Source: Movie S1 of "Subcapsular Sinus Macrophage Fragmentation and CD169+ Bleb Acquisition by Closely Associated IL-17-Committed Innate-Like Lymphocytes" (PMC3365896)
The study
The authors examine CD169+ macrophages at the subcapsular sinus of mouse lymph nodes, and lymphocytes found in the same organ, using flow cytometry, stained sections, bone marrow chimeras and live two-photon imaging.

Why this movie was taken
Stained sections give only fixed positions, so live cells were filmed in an intact, explanted lymph node from a Cxcr6 GFP/+ reporter mouse. Green is CXCR6-GFP (cells expressing the chemokine receptor CXCR6); red is CD169+ macrophages, labelled by anti-CD169-biotin/streptavidin-PE injected under the skin; cyan is transferred CFP+ B cells; dark blue is collagen. B cells and antibody were given 20-24 h before imaging. Single panel, a 12 µm maximum intensity z projection. Printed labels: SCS, subcapsular sinus; FO, follicle; IF, interfollicular region. The clock (h:min:s) runs from 00:00:00 to 00:27:30; scale bar 50 µm. No stimulus or drug treatment is mentioned.

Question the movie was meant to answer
Where are the CXCR6-GFP cells relative to the labelled macrophages, and how, if at all, do they move over time?

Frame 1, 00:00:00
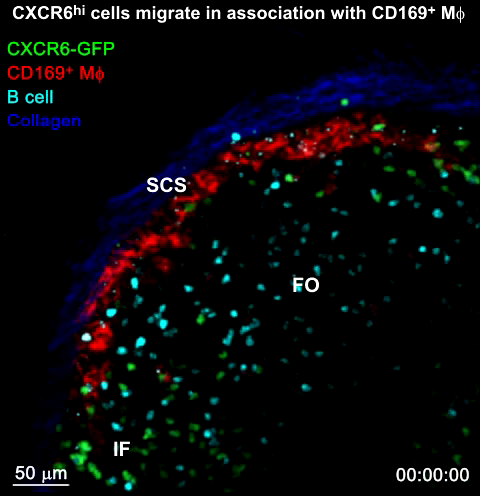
This lymph node's outer edge is a filter for incoming lymph. Lymph enters the subcapsular sinus beneath the collagen capsule, and CD169+ macrophages at the sinus floor capture particles and microbes from it. In other studies they also pass antigen to follicular B cells. Antibody injected under the skin probably reached them by this same route, and it now marks a nearly continuous macrophage layer just inside the capsule, thinning toward the interfollicular region. Transferred B cells have already homed to the follicle and lie scattered through it.

CXCR6-GFP reports cells expressing the receptor for CXCL16, typically innate-like lymphocytes and effector or memory T cells; GFP alone does not say which. One Cxcr6 allele remains intact, so receptor function is probably largely preserved. These cells are unevenly placed: they crowd the interfollicular region and gather near the far end of the macrophage layer, a few lie on or just beneath the macrophages, and the follicle's centre holds very few. One sits out by the capsule.

With no stimulus given, this is presumably near-resting surveillance. The time series will test whether GFP+ cells patrol the macrophage layer, park there or merely pass through. A single frame cannot show that, and overlap within a 12 µm projection does not prove contact.

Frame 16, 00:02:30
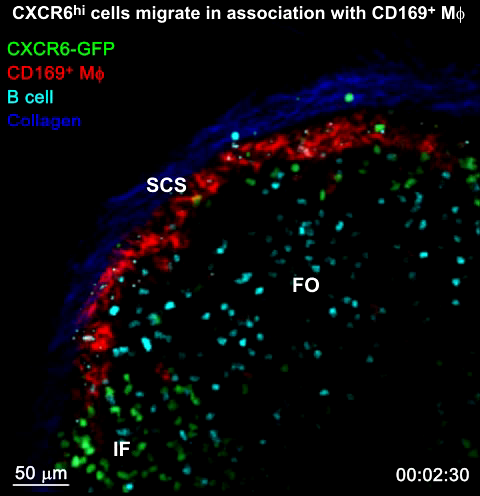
The lymphocytes are crawling through a stationary scaffold. The CD169+ macrophages and capsule collagen keep their outlines, so tissue drift cannot explain the repositioning of B cells and GFP+ cells. Many interfollicular GFP+ cells change place and shape, elongating or bending as amoeboid lymphocytes do, yet the region stays crowded: individuals move while the population holds its place. Local chemokine or stromal cues probably keep them there.

At the macrophage layer, behaviour is mixed. One GFP+ cell appears to advance about 10 µm along the layer's inner face, still overlapping macrophage signal, and another beneath the layer shifts a similar distance. A third, farther along, stays put but rounds up. This favours local crawling with pauses over uniform parking, though contact remains unproven. The cell by the capsule stays round and shifts only slightly.

B cells also rearrange within the follicle, so motility is not special to GFP+ cells. Some disappearances may be cells leaving the 12 µm slab.

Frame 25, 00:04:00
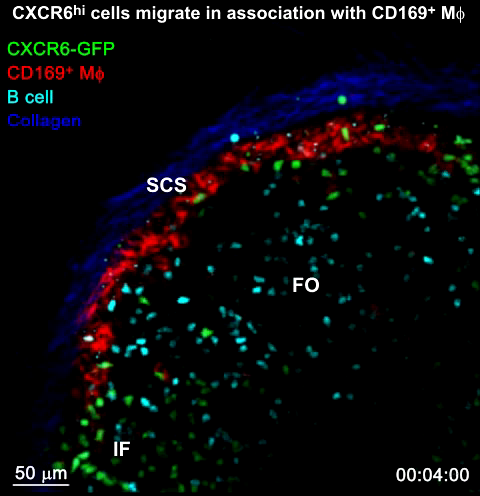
GFP+ cells are now entering the macrophage layer as well as crawling beside it, so the interfollicular crowd and the sinus-lining population appear to exchange members. The clearest case is a cell at the interfollicular margin: it stretches and covers about 20 µm in 90 s, ending over the CD169+ macrophages. That speed, over 10 µm/min, fits active amoeboid crawling, since the macrophages keep their outlines.

Farther along, another elongated GFP+ cell appears within the layer by 03:30. It probably rose from outside the imaged slab, because no approach is visible. Neighbours on the macrophages stay nearly in place and change shape, so probing with little displacement coexists with fast travel.

The follicle is not closed to these cells. One GFP+ cell near its edge edges toward the layer, and another brightens among the B cells, probably arriving from a different depth. The capsule cell stays round and creeps only about 6 µm. Why cells approach the macrophages, by chemokine guidance or chance, remains open.

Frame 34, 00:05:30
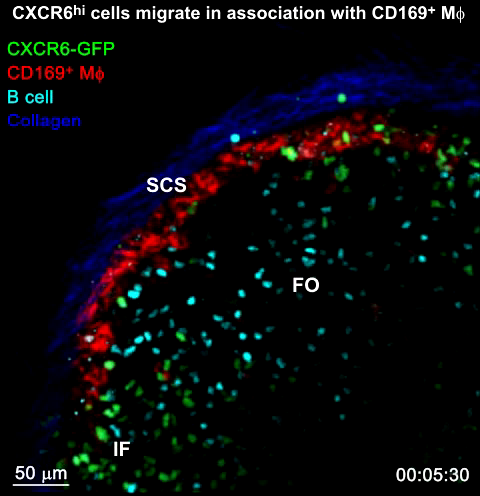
GFP+ cells now approach the macrophage layer from the follicle as well as from the interfollicular region. Two cells among the B cells travel roughly 20 µm in 90 s, both toward the layer. The outer one covers most of this by 05:00, then slows short of the macrophages; the deeper one starts slowly and elongates before speeding up. A bright neighbouring B cell moves only about 7 µm, so these GFP+ cells are fast even among motile lymphocytes. Their shared direction could reflect guidance, but two tracks cannot exclude chance.

Along the top of the layer, two GFP+ cells that sat just beneath the macrophages give way to a bright cluster overlapping them, probably the same cells moving outward about 10 µm. Arrival is often followed by pausing: the elongated cell on the layer near the interfollicular margin rounds up almost in place, and two others within the layer barely move. The layer therefore looks like a place where cells slow down, perhaps through adhesion to macrophages, though this is untested. The capsule cell is nearly stationary.

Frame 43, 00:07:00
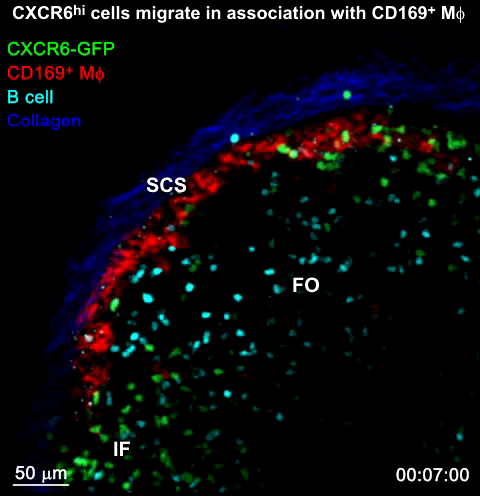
GFP+ cells are gathering at the far end of the macrophage layer, where GFP signal rises by about half in 90 s while B-cell and macrophage signals do not rise with it. Several now overlap the CD169+ macrophages there. Local crawling or movement up from another depth could both supply them, because few approaches can be followed.

Travel elsewhere is not steadily toward the macrophages, which weakens the guidance reading from the last interval. The outer follicular cell slows sharply, covering only about 7 µm; it bends, stretches, then reorients beside the layer, as amoeboid cells do when sampling a direction. The deeper one forks by 06:00, as if extending competing protrusions, and cannot be followed after that.

Near the top, one GFP+ cell over the macrophages hardly moves, while the neighbouring bright cluster resolves into two cells strung along the layer. Near the interfollicular margin, the bright, rounded cell disappears between 06:00 and 06:30, probably by changing depth, while an elongated cell overlaps the macrophages farther down. Individuals thus turn over while the group at the layer grows, consistent with transient adhesion, though contact remains unproven.

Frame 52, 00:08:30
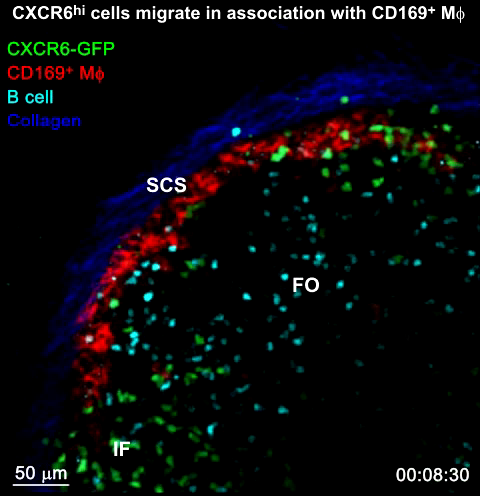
The follicular GFP+ cell that had reached the inner edge of the macrophage layer has effectively stopped there. It stays within a few µm for 90 s while it rounds up, puts out short protrusions by 08:00 and rounds again, so it is still probing its surroundings. This strengthens the idea that cells slow beside the layer, perhaps by adhesion.

Elsewhere, movement runs along and away from the macrophages. The two GFP+ cells strung along the top of the layer draw together into one compact cluster by 08:00, while a group just beneath spreads out, with a bright GFP+ signal now overlapping the macrophages. Near the interfollicular margin, the elongated cell slips about 10 µm back toward that region, so arrival is reversible.

At the far end, GFP+ cells appear on the capsule side of the layer by 08:00, perhaps in the sinus itself. Arrival from another depth is equally possible, as no crossing is visible.

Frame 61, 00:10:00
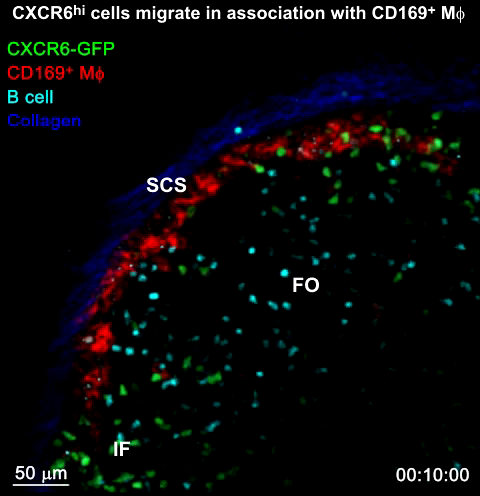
Neighbouring GFP+ cells at the same stretch of the macrophage layer now behave differently: one crawls, the other stays. The compact cluster near the top separates by 09:00; one cell keeps its place over the CD169+ macrophages, while its partner travels nearly 20 µm along the layer's inner face, tapering as it goes. Since both share much the same surroundings, each cell's own state, such as integrin adhesion or polarity, probably helps decide whether it moves. Another GFP+ cell overlapping the macrophages barely shifts, extending its long stay.

Other cells do not converge on the layer. In the nearby follicle, one GFP+ cell moves about 12 µm deeper while its neighbour stays put. The round cell at the layer's inner edge toward the interfollicular region fades and is gone by 09:30, without a visible exit track.

At 10:00 collagen, macrophages and the capsule cell dim together, suggesting a focus or depth shift, so the sparser interfollicular GFP+ cells need not have emigrated.

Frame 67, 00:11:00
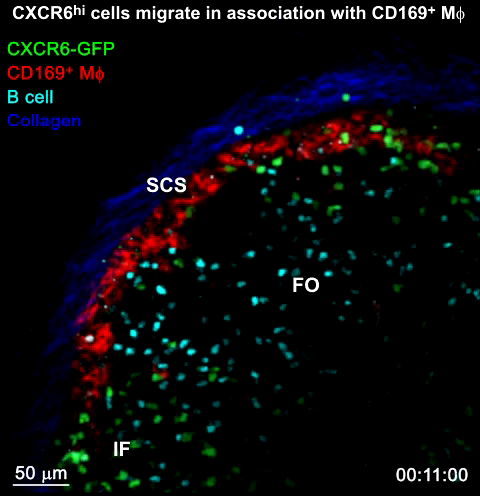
Individual GFP+ cells switch between crawling and pausing within a minute or two. At the inner face of the macrophage layer, the cell that had been crawling and tapering rounds up by 10:30 and stays there. The neighbour that had held its place over the CD169+ macrophages then slides about 10 µm off them to the follicular side, mostly after 10:30. The earlier contrast between them therefore looks less like two fixed cell types and more like transient states, perhaps cycles of polarity or integrin adhesion. Stopping is not universally brief, though: two GFP+ cells over the macrophages near the top hardly move, and a dim one farther down the inner edge stays put.

One follicular GFP+ cell drifts about 7 µm toward the layer as its neighbour fades, while a capsule-side cell at the far end vanishes after 10:30, with no exit track.

Collagen, macrophages and the capsule cell all brighten again, supporting the focus-shift reading at 10:00, so the extra interfollicular GFP+ cells and brighter B cells need not be arrivals.

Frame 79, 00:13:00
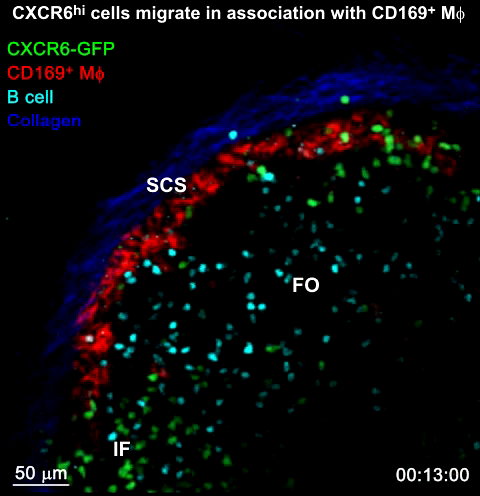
GFP+ cells collect around a paused neighbour beside the macrophage layer while others a short way inside the follicle crawl fast. One GFP+ cell at the layer's inner face holds its position for 2 min, with a B cell close against it that shifts only about 5 µm. The GFP+ cell that had just slid off the macrophages reaches this pair by 11:30 and lies over the B cell by 12:00, then is no longer separable from it by 13:00. A dimmer GFP+ cell also lingers nearby. They may share an adhesive surface or simply a narrow space, and the projection cannot show that they touch.

In the follicle beneath, a bright GFP+ cell stays nearly still until 12:00, then covers about 14 µm in a minute, roughly parallel to the layer, not onto it. Another appears deep among the B cells by 12:00 without a visible approach, probably from another depth, then elongates and crawls about 10 µm. This argues against steady attraction to the macrophages.

Two GFP+ cells over the macrophages near the top, a dim one farther along and one beside an isolated CD169+ patch barely move. Retention therefore lasts minutes.

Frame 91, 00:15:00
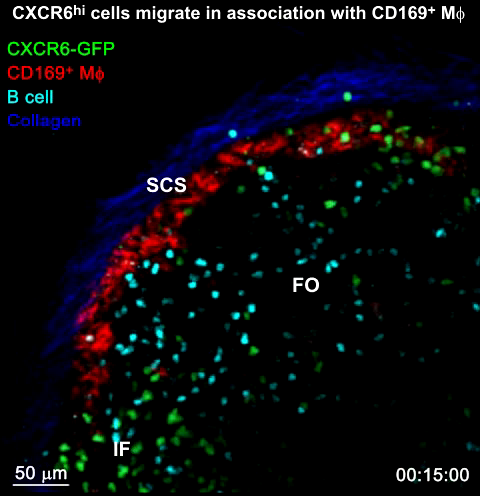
GFP+ cells keep crawling through the follicle and interfollicular region, while several at macrophages stay parked, so mobility now appears to depend on location as well as on each cell's own state. The cell at the layer's inner face and its B-cell neighbour stay side by side throughout, making their pause at least 4 min long. Two GFP+ cells over CD169+ macrophages near the top still barely shift. A GFP+ cell beside an isolated CD169+ patch has kept within about 3 µm since 07:00, so long pausing does not require the continuous layer.

In contrast, the cell deep among the B cells travels about 15 µm in 2 min, becoming more compact. The bright cell beneath the layer reverses: having crawled one way until 13:30, it goes back about 17 µm by 15:00, parallel to the layer. A cell that turns round in place is searching locally rather than following a steady gradient.

Near the interfollicular margin, GFP+ signal forms a curved strand about 25 µm long at 14:00, then compacts at its follicular end by 14:30. This may be one cell retracting its rear, or two in single file.

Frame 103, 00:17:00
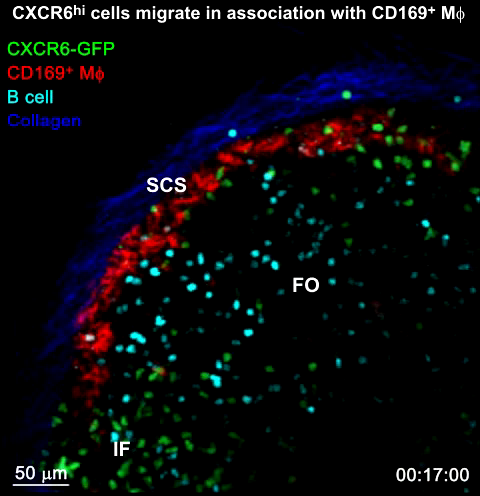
GFP+ cells at long-held places near the top of the macrophage layer fade and brighten almost in place, which suggests that movement in depth contributes to turnover there. One long-resident cell over the CD169+ macrophages shrinks at 16:30 and is almost undetectable at 17:00 without crawling away. A dim GFP+ cell about 12-15 µm from it brightens over the same 2 min. A third resident, at the layer's upper edge, does not shift at all. The GFP+ cell now at the inner face nearby crawled in from the follicle, so it is not the missing resident.

At the inner face, the paused GFP+ cell dims beside its B cell at 16:00, but by 16:30 a GFP+ cell again lies against that B cell, about 9 µm from the former position. It may be the same cell, or its neighbour. Farther along, a GFP+ cell appears within the layer by 16:00, then lies about 10 µm nearer the capsule, suggesting passage between macrophages, though depth overlap could mimic this.

In the follicle, one GFP+ cell travels about 25 µm in 2 min toward the interfollicular side. At the isolated CD169+ patch, one GFP+ cell stays put, now parked for 10 min, while others overlap the patch.

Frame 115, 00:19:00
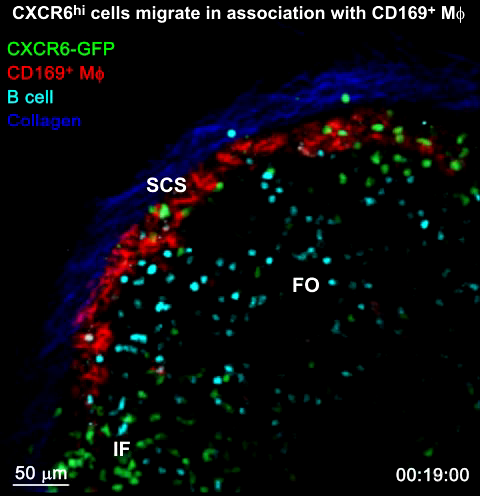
GFP+ cells are filling places within the macrophage layer. Midway along it, where one small GFP+ cell sat toward the capsule, a second lies beside it by 17:30, enlarges and brightens by 18:00, and both are still there at 19:00. The GFP+ cell at the inner face hardly moves, so the newcomer probably rose from another depth. A further GFP+ cell shows among the macrophages nearby at 17:30 and fades by 19:00, so not every arrival stays.

Near the top, the resident that had dimmed is visible again by 18:00, within about 5 µm of its former place, so it had probably only sunk out of the imaged slab. It and a neighbour about 12 µm away keep their positions over the CD169+ macrophages. Fading therefore cannot be read as departure here, and the layer holds some individuals for many minutes, perhaps through adhesive ligands.

At the inner face, the GFP+ cell and B cell remain side by side. The long-parked cell beside the isolated CD169+ patch leaves by 18:00, so pausing there is prolonged but reversible; one GFP+ cell lies just beside the patch at 19:00. A B cell now lies there too, and other B cells elongate near the interfollicular margin, so motility remains general.

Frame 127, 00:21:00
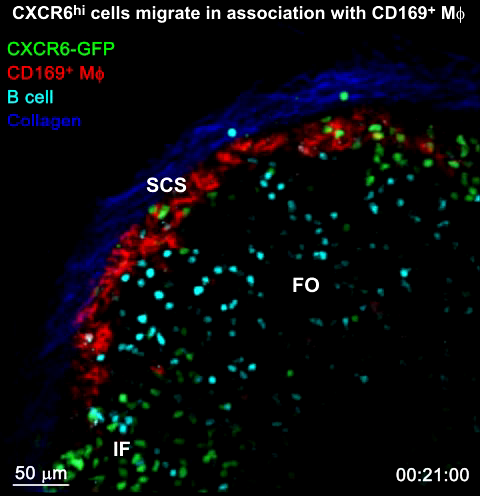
GFP+ cells still travel fast near the interfollicular margin while others hold their places in the macrophage layer. A bright GFP+ cell, first lying between elongated B cells, crawls about 30 µm in 2 min toward the end of the layer, fastest before 20:30. By 21:00 it overlaps a B cell that itself moved about 10 µm to the same spot. The two probably converge on a shared path or surface; the projection cannot show whether they touch, and nothing here shows that they recognise each other.

Near the top, two GFP+ cells about 12 µm apart barely move over the CD169+ macrophages, and the one at the layer's upper edge has not shifted since filming began. Retention can thus outlast 20 min for some cells. Midway, both GFP+ cells and the one at the inner face keep their places. The inner-face GFP+ cell and B cell farther toward the top also stay together. Another inner-face cell is lost, with only a dim GFP+ cell slightly deeper. The isolated CD169+ patch has almost no adjoining GFP+ signal and no B cell against it by 21:00, confirming that stays there are temporary.

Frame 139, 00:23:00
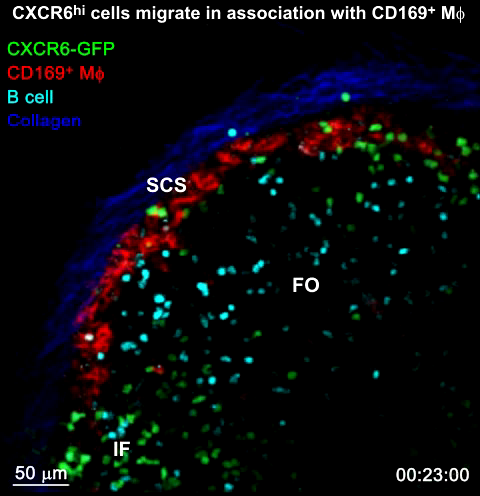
A long-resident GFP+ cell now leaves its place in the macrophage layer by crawling. Near the top, after holding almost the same position for many minutes, it elongates and slides about 14 µm from within the CD169+ macrophages to their inner edge by 23:00. Its neighbour stays, and the one at the layer's upper edge still has not moved. Residence there is therefore long but reversible.

At the interfollicular margin, the fast cell that overlapped a B cell separates from it by 21:30 and moves about 15 µm toward the capsule, past the thin end of the macrophage layer. This is a possible crossing into the subcapsular sinus. In intravital work, about 3% of such cells in the sinus region crossed each way in 30 min (PMC5017864). The sinus floor is not labelled here, so a crossing is not proven.

Deeper in, a dim GFP+ cell and a B cell stay close while both move toward the midpoint of the layer, the B cell by about 17 µm. At the inner face, a GFP+ cell appears by 22:00 against another B cell and stays. A GFP+ cell again lies beside the isolated CD169+ patch from 21:30. Midway, the two GFP+ cells keep their places but draw together.

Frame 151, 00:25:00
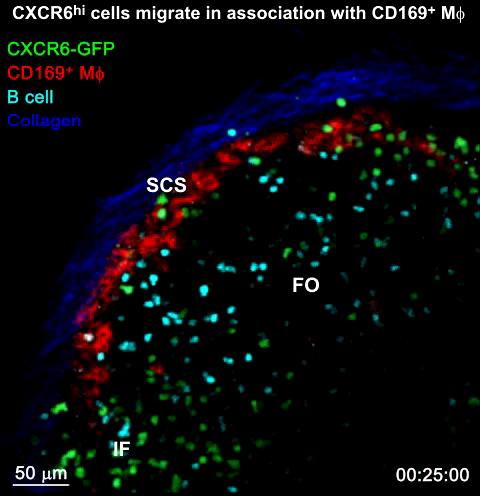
A GFP+ cell now leaves the macrophage layer for the follicle, a clear exit over the full width of the layer's inner edge. It first shows faintly over the CD169+ macrophages at 23:30, is bright at their inner edge by 24:00, stretches toward the follicle by 24:30 and has shortened again beside the B cells by 25:00. It covers about 15 µm in 90 s, with the lengthening and shortening of amoeboid crawling. Its brightening may reflect a change of depth, so it could have risen from below the macrophages rather than from among them.

The opposite route is also in use. The fast cell that passed the layer's interfollicular end keeps crawling, about 16 µm more toward the capsule.

Midway along the layer, the two GFP+ cells separate again: the larger stays, while the smaller moves about 13 µm along the capsule side. Near the top, the former resident rests at the layer's inner edge, two GFP+ cells over the macrophages barely move, and the inner-face group spreads out. A GFP+ cell and a B cell remain pressed together at the inner face. Exchange and retention thus continue together.

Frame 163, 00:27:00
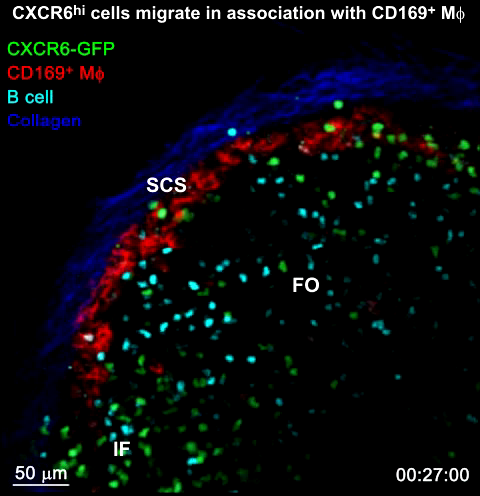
The GFP+ cell that left the macrophage layer keeps going into the follicle, so its exit was not just a brief probe. It covers another 17 µm or so at a fairly steady pace, passing between B cells. Beyond the layer's interfollicular end, the cell heading for the capsule crawls about 10 µm more onto a B cell by 26:00. By 26:30 it lies just past that B cell and then dims while the B cell remains, again a crossing of paths. Over about 7 min it has gone roughly 70 µm, from the interfollicular region to the capsule side of the thin end of the layer. That is the longest journey followed here and fits entry into the sinus, though no sinus marker confirms it.

The GFP+ cell that had paused against a B cell at the inner face since 22:00 detaches by 26:30, trailing a tail, so this pairing lasted minutes yet broke. GFP+ signal beside the isolated CD169+ patch is gone by 27:00, after several minutes there. Midway along the layer, the larger cell stays put while its partner shifts about 9 µm along the capsule side. Near the top, two GFP+ cells over the macrophages barely move.

Across the movie so far, the layer combines long retention with exchange. The cause is untested here.

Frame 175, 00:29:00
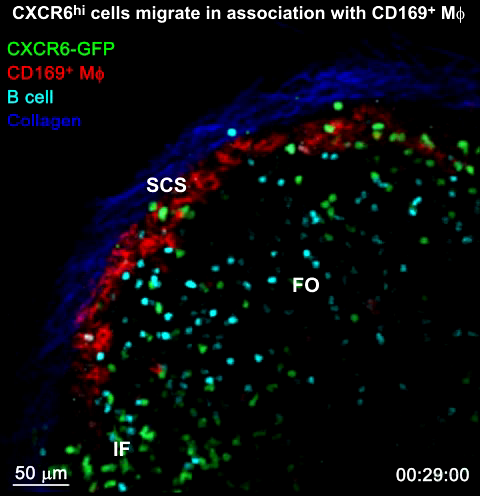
GFP+ cells continue to approach and hold places by the macrophage layer while others crawl through the follicle, so exchange remains two-way. The GFP+ cell that detached from its B cell crawls about 19 µm along and onto the layer's inner edge, mostly before 28:30, then slows. It has gone from one stopping place beside the macrophages to another, which fits reversible slowing there. Residents over the macrophages near the top, and the midway pair, barely move, so retention lasts minutes more.

A GFP+ cell first overlapping a follicular B cell stretches away and covers about 19 µm in 2 min while the B cell moves only a few µm, another passing encounter. The cell that left the layer earlier turns and crawls about 17 µm deeper among the B cells, still moving 5 min after its exit. Leaving the layer thus returns a cell to sustained follicular crawling.

GFP signal returns beside the isolated CD169+ patch by 28:00 and persists. This supports reusable stopping sites; whether macrophage ligands, stroma or geometry cause the stops is untested.

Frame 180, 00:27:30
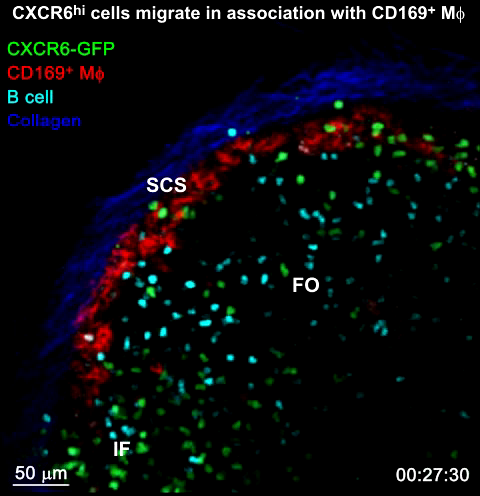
The CXCR6-GFP+ cells keep their mix of retention and crawling to the latest clock time, 29:30; the present frame only repeats the view at 27:30, so its differences from 29:00 are an earlier state rather than new movement. In the 30 s after 29:00, the cell newly arrived at the inner edge of the macrophage layer shifts only about 5 µm, supporting slowing there. GFP signal stays beside the isolated CD169+ patch. An elongated GFP+ cell near the interfollicular region shortens almost in place, while a brighter neighbour crawls about 6 µm, so pausing is not confined to macrophages.

The midway pair and two GFP+ cells over the upper macrophages hold nearly the same places. One of the latter, at the layer's upper edge, has stayed within about 3 µm since 00:00, so for it residence spans the whole film. For others it lasted minutes and ended by crawling off or by loss from the slab. This fits surveillance of the sinus floor. In other work, blocking CD169 increased crossing of the sinus floor, and LFA1 and ICAM1 were needed for return to the tissue (PMC5017864). Neither was tested here.

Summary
The lymph node filters incoming lymph. CD169+ macrophages line the subcapsular sinus beneath the collagen capsule and capture material there. In this explanted node they form a fixed layer, while CXCR6-GFP+ lymphocytes and B cells crawl beneath it. GFP+ cells crowd the interfollicular region and the upper layer and are sparse in the follicle's centre. From 00:00 to 08:00 GFP+ signal gathered along the upper layer, rising about twofold at its far end and more beside it, then partly declined by 15:00. Individuals switched between crawling, up to about 15 µm/min, and pausing. Some stayed: one cell at the layer's upper edge kept within about 3 µm for the whole film, and another sat beside an isolated CD169+ patch for 10 min (07:00–17:00). Others left: a resident seen since 03:30 slid to the inner edge at 21:00–23:00, and one cell went from the layer into the follicle at 23:30–29:00. Another crawled about 70 µm from the interfollicular region to the capsule side of the layer's thin end (19:00–26:00). The clock runs to 29:30; the last frame repeats 27:30.

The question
The movie answers partly. Position is clear within this slab: GFP+ cells overlap the macrophages, line their inner face and crowd the interfollicular region. Motility is clear too: they neither all park nor all patrol. GFP+ cells over or within 10 µm of the layer moved at a median of about 2 µm/min, against about 5 µm/min beyond 20 µm. B cells also slowed near the layer, so slowing there is not special to GFP+ cells. Contact remains unproven because the 12 µm projection merges depths: one resident faded at 17:00 and reappeared in place by 18:00. Adhesion was not tested. In later intravital work such cells crossed the sinus floor both ways; CD169 helped hold them in the sinus, and return to the tissue needed LFA1 and ICAM1 (PMC5017864).

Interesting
1. GFP+ cells are several times sparser beside the dense macrophage stretch between the layer's midpoint and the interfollicular end than along its other parts, while B cells are densest there. Macrophages alone may not set placement. CCL20 acting on CCR6 is a better candidate than CXCL16, since loss of CXCR6 reportedly did not alter distribution (unpublished observation in PMC5017864). I am fairly sure of the pattern here, unsure of the cause. Test: map CCL20 and cells in three dimensions across many nodes, with and without CCR6.

2. Residence times differ widely: the whole film for one cell, minutes for others. These could be different subsets or adhesion states. Test: photoconvert single cells, track them in full z-stacks, then block CD169 or LFA1.

3. GFP+ cells lie against single B cells at the inner face for minutes (10:30–15:30 and 22:00–26:30) before shifting or leaving. This could be recognition or a shared resting place. Test: compare with chance overlap in three dimensions, and image cell contact directly.

